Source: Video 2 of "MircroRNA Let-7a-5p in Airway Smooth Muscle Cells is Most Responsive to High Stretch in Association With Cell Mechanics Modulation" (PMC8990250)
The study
The authors ask whether let-7a-5p affects the shape, stiffness, traction force and migration of cultured primary human airway smooth muscle cells. They transfect the cells with let-7a-5p mimics (to raise its level), inhibitors (to lower it) or the matching scramble controls.

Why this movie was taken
It appears to belong to the scratch-wound assay of horizontal migration. A confluent monolayer in a 6-well plate was transfected, scratched with a sterile micropipette tip, washed, and imaged live in a chamber with controlled CO2 and temperature. The file has no descriptive caption or label, so which of the four transfections is shown is not known. It is a single greyscale transmitted-light view with no fluorescent marker; the scratch runs across the frame, with cells above and below. There are 13 frames. The paper reports wound areas at 0, 6, 12, 18 and 24 h, but the frame interval is not given; no clock or scale bar is visible.

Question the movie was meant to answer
How do the cells at the wound edges behave over time, and does the cell-free area change?

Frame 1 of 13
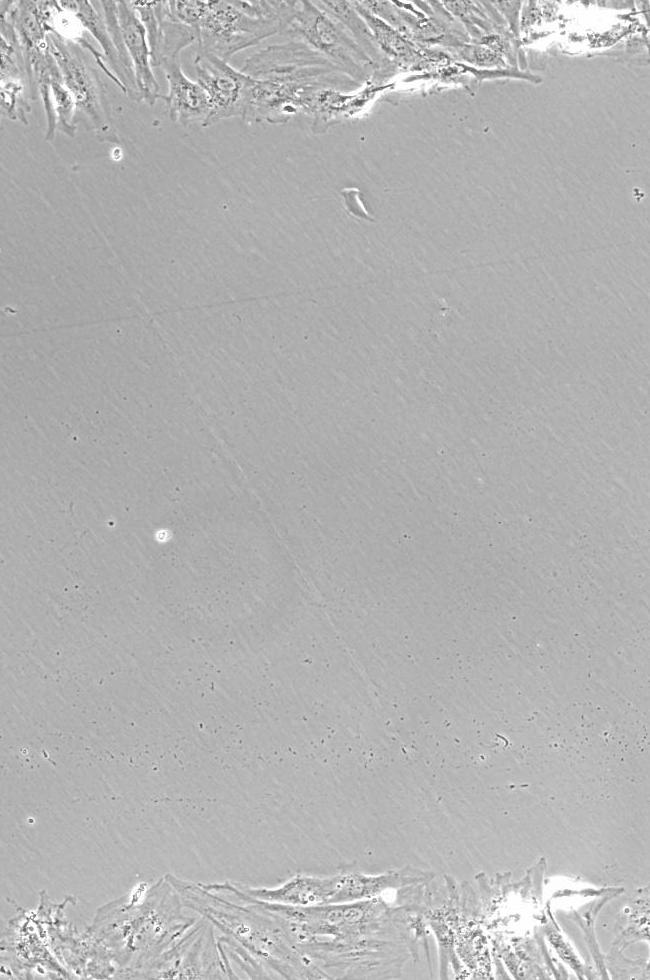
Airway smooth muscle cells are the contractile cells wrapped around the bronchi. In culture they spread, pull on the substrate through actomyosin bundles anchored at focal adhesions, and can migrate. The scratch removes neighbours from one side of the edge cells. In other adherent cultures, that free edge prompts cells to polarise, extend Rac- and Arp2/3-driven lamellipodia, grip new substrate and use myosin to bring up the rear. Smooth muscle cells couple loosely, so they often advance as individuals rather than as a tight epithelial-type sheet. Let-7a-5p represses target mRNAs, so changing its level could alter the cytoskeletal and adhesion proteins behind this crawling. Which transfection these cells received is unknown.

Here the wound is wide open and probably fresh: almost no cells occupy the gap, apart from a small isolated body near the upper margin, perhaps a detached cell or fragment. Behind both margins the cells are flat, elongated and closely packed, some with fine streaks suggesting stress fibres. The edges are ragged, and phase-bright, thickened cells there were probably rolled up or injured by the tip. Short spikes at both margins could be retraction fibres or early protrusions; one frame cannot tell which. No cell yet shows a broad lamella committed to the gap.

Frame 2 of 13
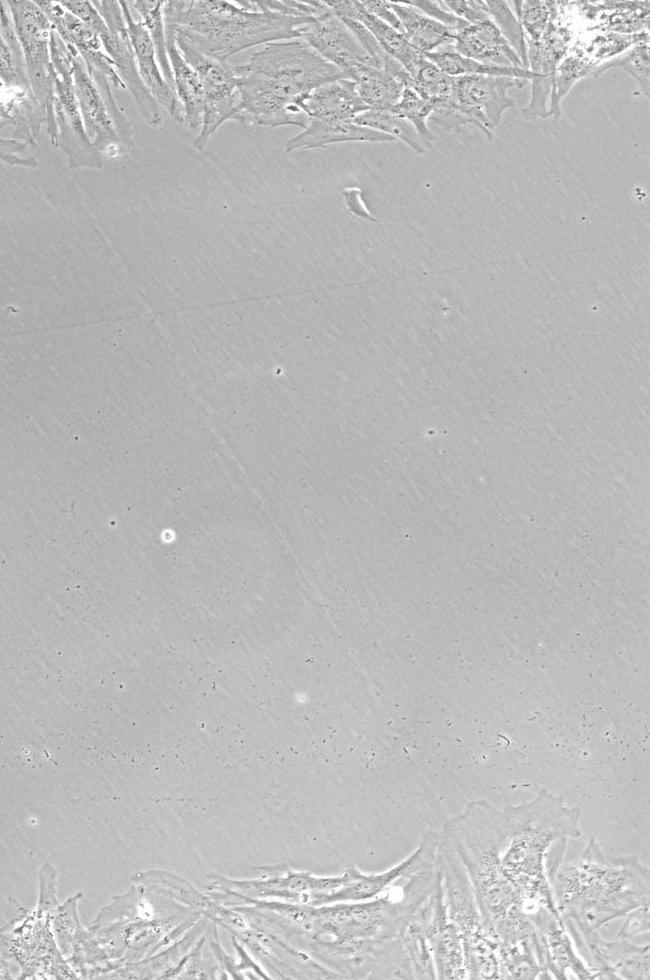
The edge cells have recovered from the scratch and begun to polarise into the gap. Along most of both margins, the thick, phase-bright rim has given way to flat, distinct cells with pointed or thin fronts, so rolled-up cells have probably re-adhered and respread, though some damaged material may have washed off. On the lower margin, where a bright clump edged with short spikes lay before, one cell now spreads a broad, thin, scalloped lamella well beyond its granular cell body. This is probably Arp2/3-driven actin growth stabilised by new adhesions, with the nucleus and organelles lagging behind.

The response is uneven. Beside that leader, elongated cells still lie parallel to the wound with a smooth, concave, phase-bright edge, suggesting tension between anchored ends rather than protrusion. The gap has lost only about 5% of its starting area, and some of that gain is spreading rather than migration. The isolated body near the upper margin has neither moved nor spread, so it is more likely a fragment than a viable cell.

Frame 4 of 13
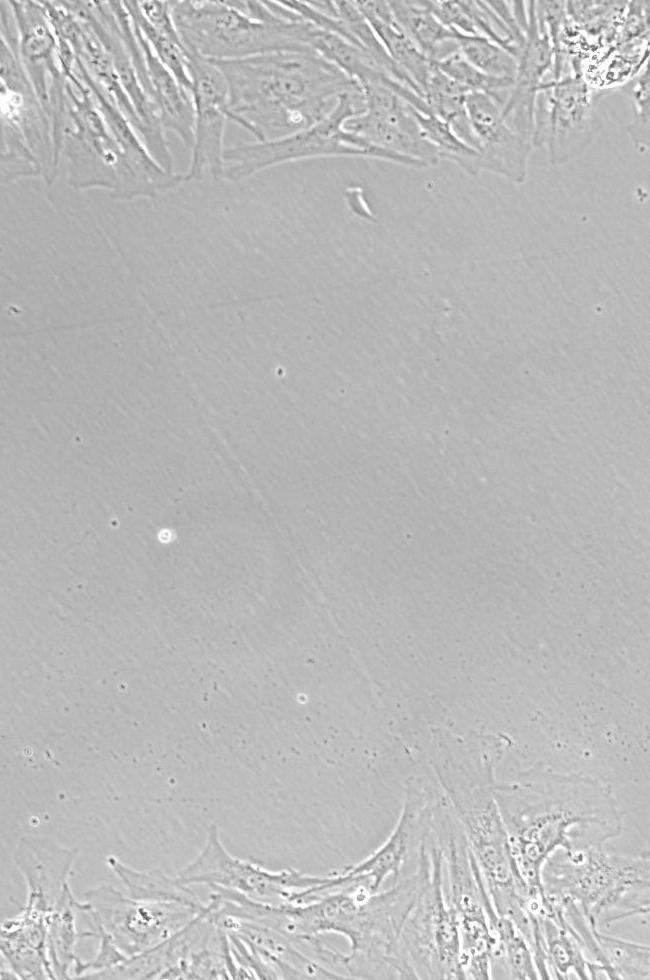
The edge cells are turning spreading into real migration, with their bodies now following their fronts. On the lower margin, a narrow neighbour of the first leader pushes out a pointed front, widens it into a thin lamella and overtakes that leader. Its granular perinuclear region moves forward behind the front, so adhesions there are probably bearing traction while myosin pulls the cell body along. The first leader keeps its broad lamella but gains less ground, so leadership is not fixed, as expected of loosely coupled cells.

The concave edge beside them has deepened because its two ends advance while its middle barely moves. That fits contractile tension strung between moving anchor points. A similar arc forms above, where a cell parallel to the wound lengthens and bows between its ends. To one side of it, a pointed cell broadens and fills the notch between groups, and its neighbours extend thin fronts. Both margins have gained ground, the lower very unevenly, but most of the gap remains open.

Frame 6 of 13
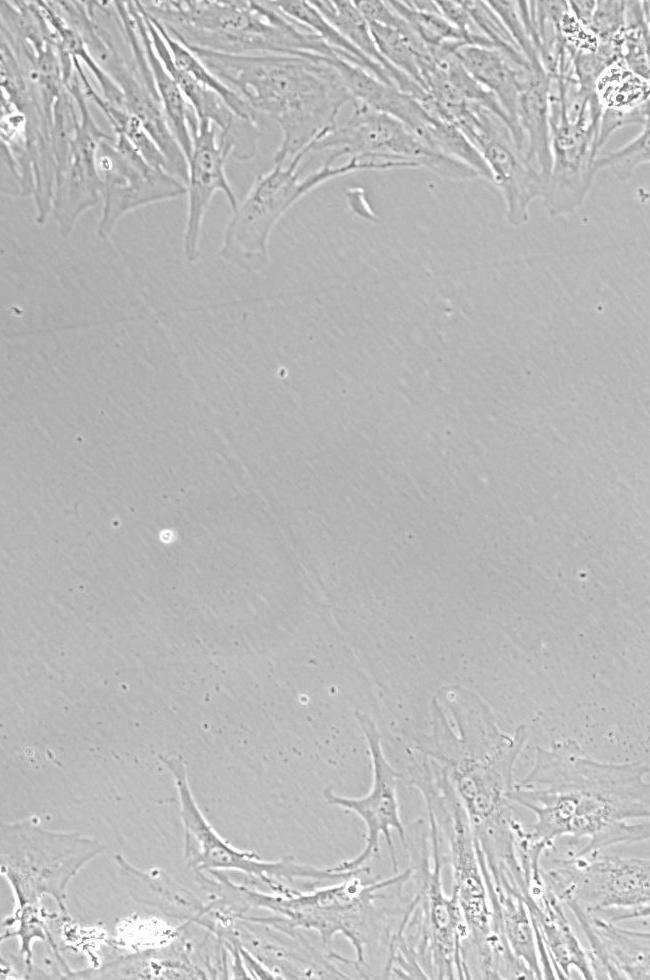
The edge cells are now breaking ranks, and those lying along the wound are turning to crawl into it. Above, the bowed cell converts one end into a broad front; its granular body then shifts into that front, leaving a long, thin tail along the margin. Myosin is probably hauling the body forward while old rear adhesions still hold. Its neighbour narrows into a spindle with a pointed front, and space opens between them, as expected of weak cell-cell coupling.

Below, the concave edge proves to be at least two elongated cells pulling toward opposite ends, so my single strung edge was too simple. One becomes a branched cell with competing protrusions; the other sends out a long, pointed front. The overtaking leader keeps advancing.

Behind the lower margin, a granular cell contracts into a very bright body with two dark cores and tapered ends, then gives way to two bubbly, granular masses side by side. Blebbing death is likely, but the paired cores and paired masses also fit a division that is failing. The gap narrows but stays mostly open.

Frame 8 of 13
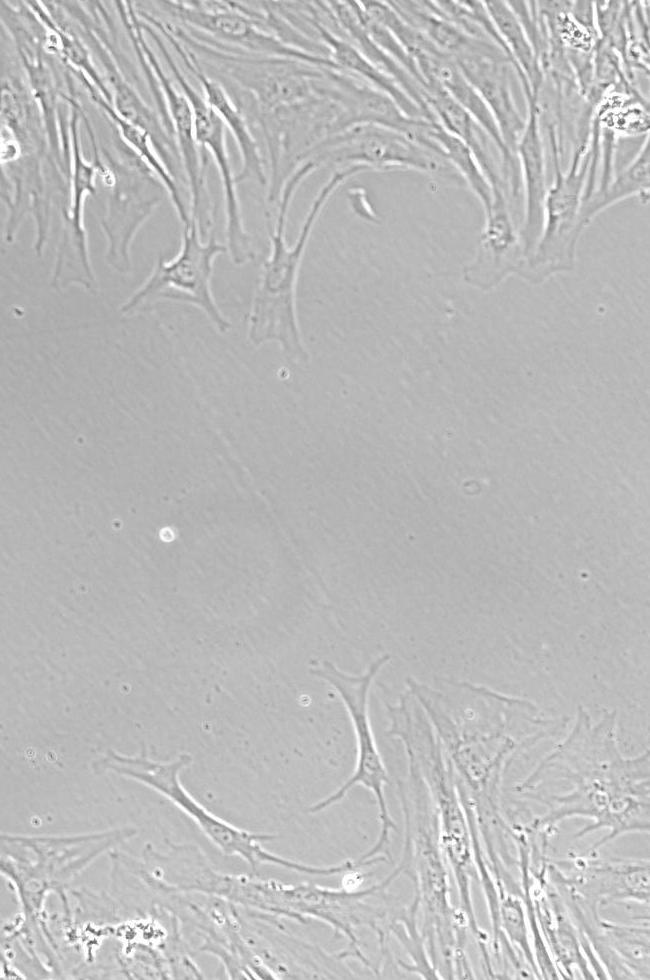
Several edge cells are now crawling out ahead of the margins, and the main limit on each seems to be steering and rear release rather than starting to move. Above, the spindle cell brings its nucleus into its front, becomes multipolar, then settles into two prongs joined by a concave edge, probably membrane under actomyosin tension between two adhesions. Its formerly bowed neighbour gains more ground, its nucleus following a long lamella while two thin tails stay anchored behind. Farther along, a blunt group extends a thin, broad front, and cells behind turn end-on to the wound.

Below, the branched cell resolves its competition: one arm lengthens and forks, the body follows, and the side arm persists without leading. The other elongated cell forks too, but veers partly along the wound. The overtaking leader now stalls, spreading sideways while its granular body catches up.

The two granular masses behind the lower margin stay compact and neither respread nor crawl, as living daughters would be expected to. That favours death, whether of one cell that broke up or of a pair after a failed division. The gap shrinks unevenly, still mostly open.

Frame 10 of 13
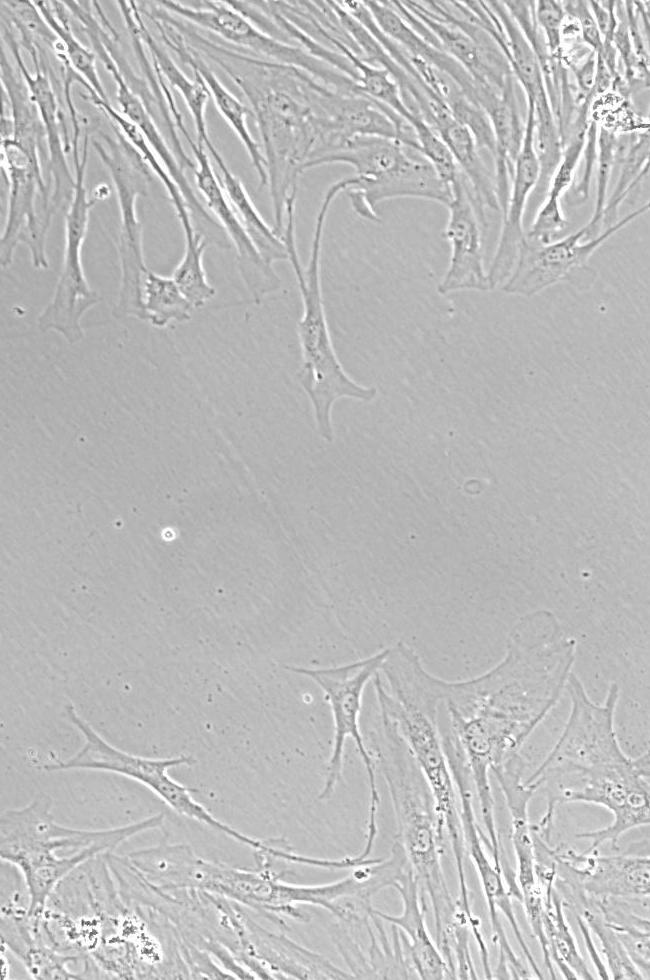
Advance now comes in cycles of reaching, pulling and collapse. The two-pronged upper cell first stretches its prongs into long arms along the wound on either side of its nucleus, then loses both and becomes two compact, granular lobes with ruffled edges. Either balanced traction failed at its adhesions, or it divided quickly between frames; two lobes are not proof of daughters. Just behind it, among the slender cells, a bright, rounded pair of bodies appears and then flattens, leaving about four nuclei where three lay before, so a division there is likely. The bowed former neighbour makes the largest upper-side gain, nucleus following front, but both thin tails still hold, so rear adhesions probably turn over more slowly than front ones.

Below, the overtaking leader's stall proves temporary: it throws a broad, very thin lamella forward, probably fresh actin growth. The branched cell's front first lengthens, then slips back where it meets a neighbour, perhaps contact inhibition of locomotion, while its nucleus catches up. The forked cell keeps reaching along the wound, its tail anchored. About three-fifths of the starting gap remains open.

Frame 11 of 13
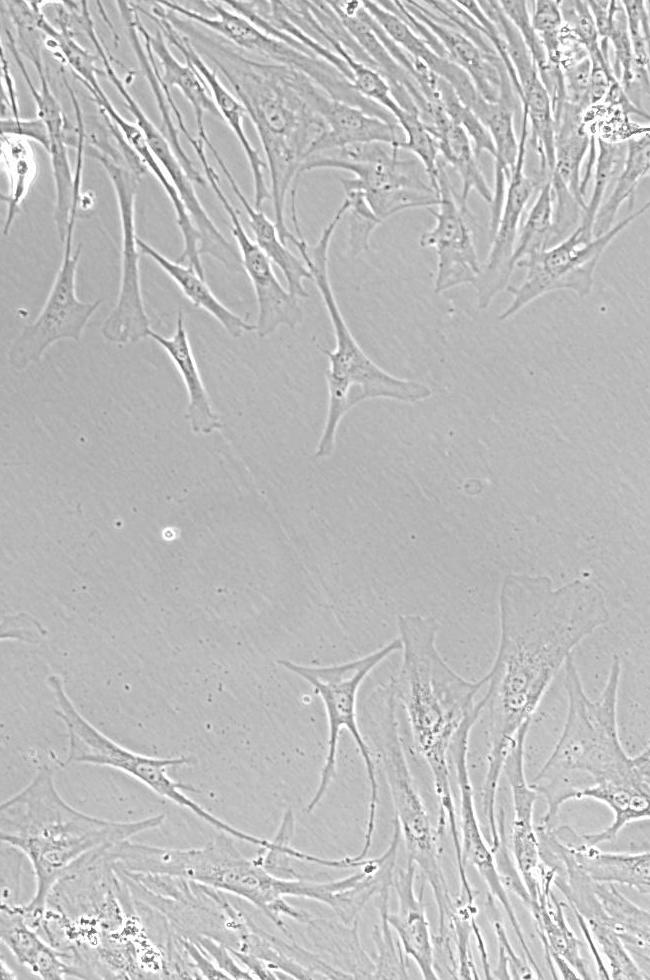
The upper margin has probably gained a migrating cell by division. The two compact lobes left by the two-pronged cell's collapse have separated into two slender cells, each with its own nucleus, so division now explains that collapse better than failed traction. In other adherent cells, focal adhesions disassemble or shrink at mitotic entry (PMC9106588), and the daughters then respread. One daughter crawls into the gap behind a small ruffled front, still touching a neighbour with a thin rear process; the other lies obliquely along the margin. Farther back, a flat cell has rounded into a bright body with two dark cores, probably another division.

The large gain by their neighbour, the formerly bowed cell, now goes partly into a widening side prong. One of its tails shortens and straightens while the other stays thin and attached, so rear release has started but is incomplete.

Below, the overtaking leader's granular body moves into the lamella it threw forward, completing a reach-and-pull cycle, and its neighbour does likewise. The branched cell hardly moves, and the forked cell reaches slightly farther with its tail still anchored. Just over half of the starting gap remains.

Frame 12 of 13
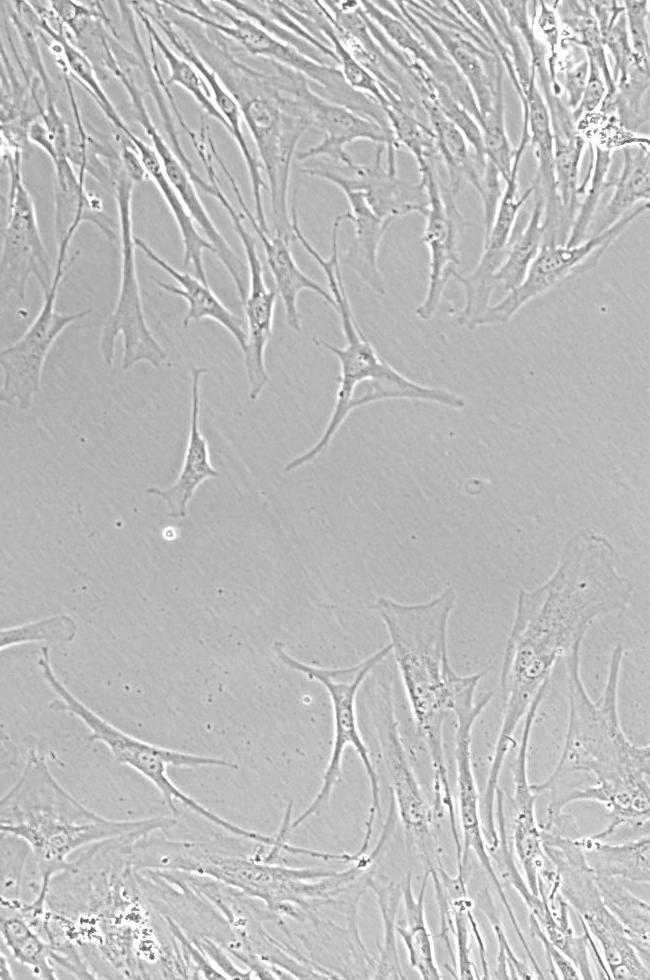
The freed daughter cell is now the fastest visible migrant, having broken every visible contact with the upper margin. Its nucleus moves forward by nearly one cell length, but its tail tip covers only about half that distance, so the cell lengthens and draws out a thin tail while its front splits into small prongs. Even this free cell therefore pulls its rear up late, probably because rear adhesions let go slowly. Its sister stays among neighbours, sprouting several competing arms and gaining little, so position and contacts probably matter more than lineage.

The formerly bowed cell stays in place: both leading prongs lengthen in diverging directions while its tails hold, and its nucleus hardly advances. Nearby, a fan-shaped lamella splits around a notch, and another narrows to a point as its nucleus follows. Farther back, the bright cell with two cores has gone and flattened cells occupy its place, probably respreading after division.

Below, the overtaking leader pushes its lamella farther, its body following. The branched cell remains stalled, and the forked cell lengthens its side arm. Slightly less than half of the starting gap is still open.

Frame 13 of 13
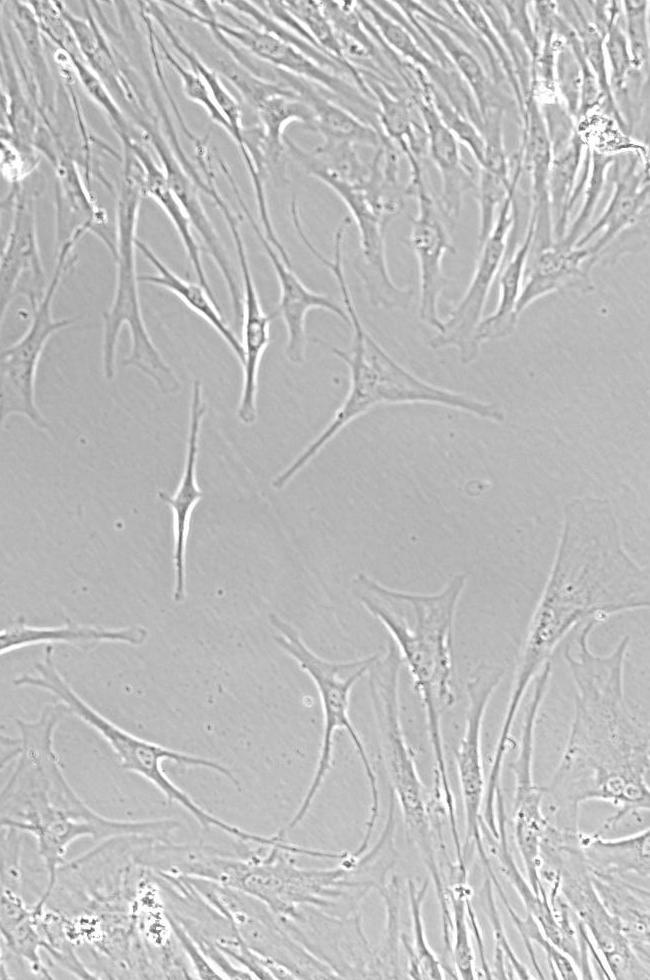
The movie ends with the wound open but nearly bridged by scattered individuals, which fits loosely coupled smooth muscle rather than a closing sheet. The freed daughter shrinks its side prongs to short spurs and sends out one long, thin front. Its nucleus advances less than half as far as in the previous interval and its tail tip hardly moves, so it is again reaching first and pulling later. Its tip now approaches a process on the lower side that is lengthening along the wound from a cell lying outside the view, though they do not visibly touch.

The formerly bowed cell stretches both prongs farther while its tails hold, so opposing traction probably keeps its nucleus nearly in place. The notched lamella above splits into two clear prongs. Below, the overtaking leader advances front and body over a lengthening tail, while its neighbour's front corners diverge around a concave edge.

About 45% of the starting gap remains. Adhesion turnover and polarity choice probably limit closure. Without knowing the transfection, none of this can be attributed to let-7a-5p.

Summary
Airway smooth muscle cells close a scratch by crawling into it: actin-driven fronts reach forward, new adhesions grip, and myosin probably pulls the nucleus and rear along. There is no clock, so times are frame numbers. In frames 1–2, disturbed edge cells on both margins flattened and sent out their first broad fronts. By frame 4, cell bodies were following. From frames 6–8, cells lying along the wound turned into it, branched and separated, as expected of loosely coupled cells. In frames 10–11, a two-pronged cell at the upper margin collapsed into two lobes that became two slender cells, probably daughters. One broke free by frame 12. By frame 13, individuals from both sides nearly bridged the gap. Cells advanced in cycles of reaching, then pulling, often held back by thin tails or by prongs stretched in different directions. Behind the lower margin, a granular cell became a bright body with two cores in frame 5, then two inert granular masses, probably dead, perhaps after a failed division. The molecular steps are inferred from other work, since nothing is labelled.

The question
Partly answered. The movie clearly shows how edge cells behave: they respread and extend fronts (frames 1–4), then migrate largely as individuals that branch, stall, retract and change leadership (frames 6–13). The cell-free area clearly falls, from about 78% of the field in frame 1 to 54% in frame 8, 46% in frame 10 and 35% in frame 13, so about 45% of the starting gap is left. It falls in every interval. Spreading, migration and probably division all contribute, so area alone does not measure migration speed. If the 13 frames cover the paper's 24 h, they would be 2 h apart, but the file does not say so. The paper's three companion wounds, also unlabelled, end anywhere from nearly filled to about half open, and their edge cells also crawl out largely as individuals, so that style is not peculiar to this wound. Without a confirmed interval, scale or transfection, the movie gives no closure rate and shows nothing about let-7a-5p's effect.

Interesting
First, a cell at the wound front probably divided (frames 9–11), and one daughter became a detached migrant. Two more probable divisions occurred behind the upper margin, where bright bodies that were paired (frame 9) or had two cores (frame 11) gave way to flat cells. Division could add cells and reset polarity and adhesions. I am fairly confident of division, though chromosomes are not visible. Another airway smooth muscle wound study had to test proliferation separately (PMC10720058). Faster imaging with labelled histone would confirm division; blocking proliferation would measure its share of closure.

Second, the formerly bowed upper cell kept its tails while its leading prongs diverged and its nucleus nearly stopped (frames 11–13). Balanced traction and slow rear-adhesion turnover could limit migration. The shape is certain, the mechanism moderately likely. Traction microscopy with labelled paxillin, or laser-cutting one prong or tail, would test it.

Third, cells behind both margins became slender and aligned with one another, obliquely at roughly 55° to the wound line rather than straight into the gap (compare frames 1, 8 and 13). Pulling by leaders or freed space could orient followers. So could the dish: fine streaks on the bare substrate run at about 47°, and protrusions can follow such features by contact guidance (PMC5662575). The alignment is clear, its cause uncertain. Scratching a smooth dish, or scratching along and across the streaks, would separate guidance from wound-driven pulling; removing leaders or perturbing N-cadherin would then test the pulling.

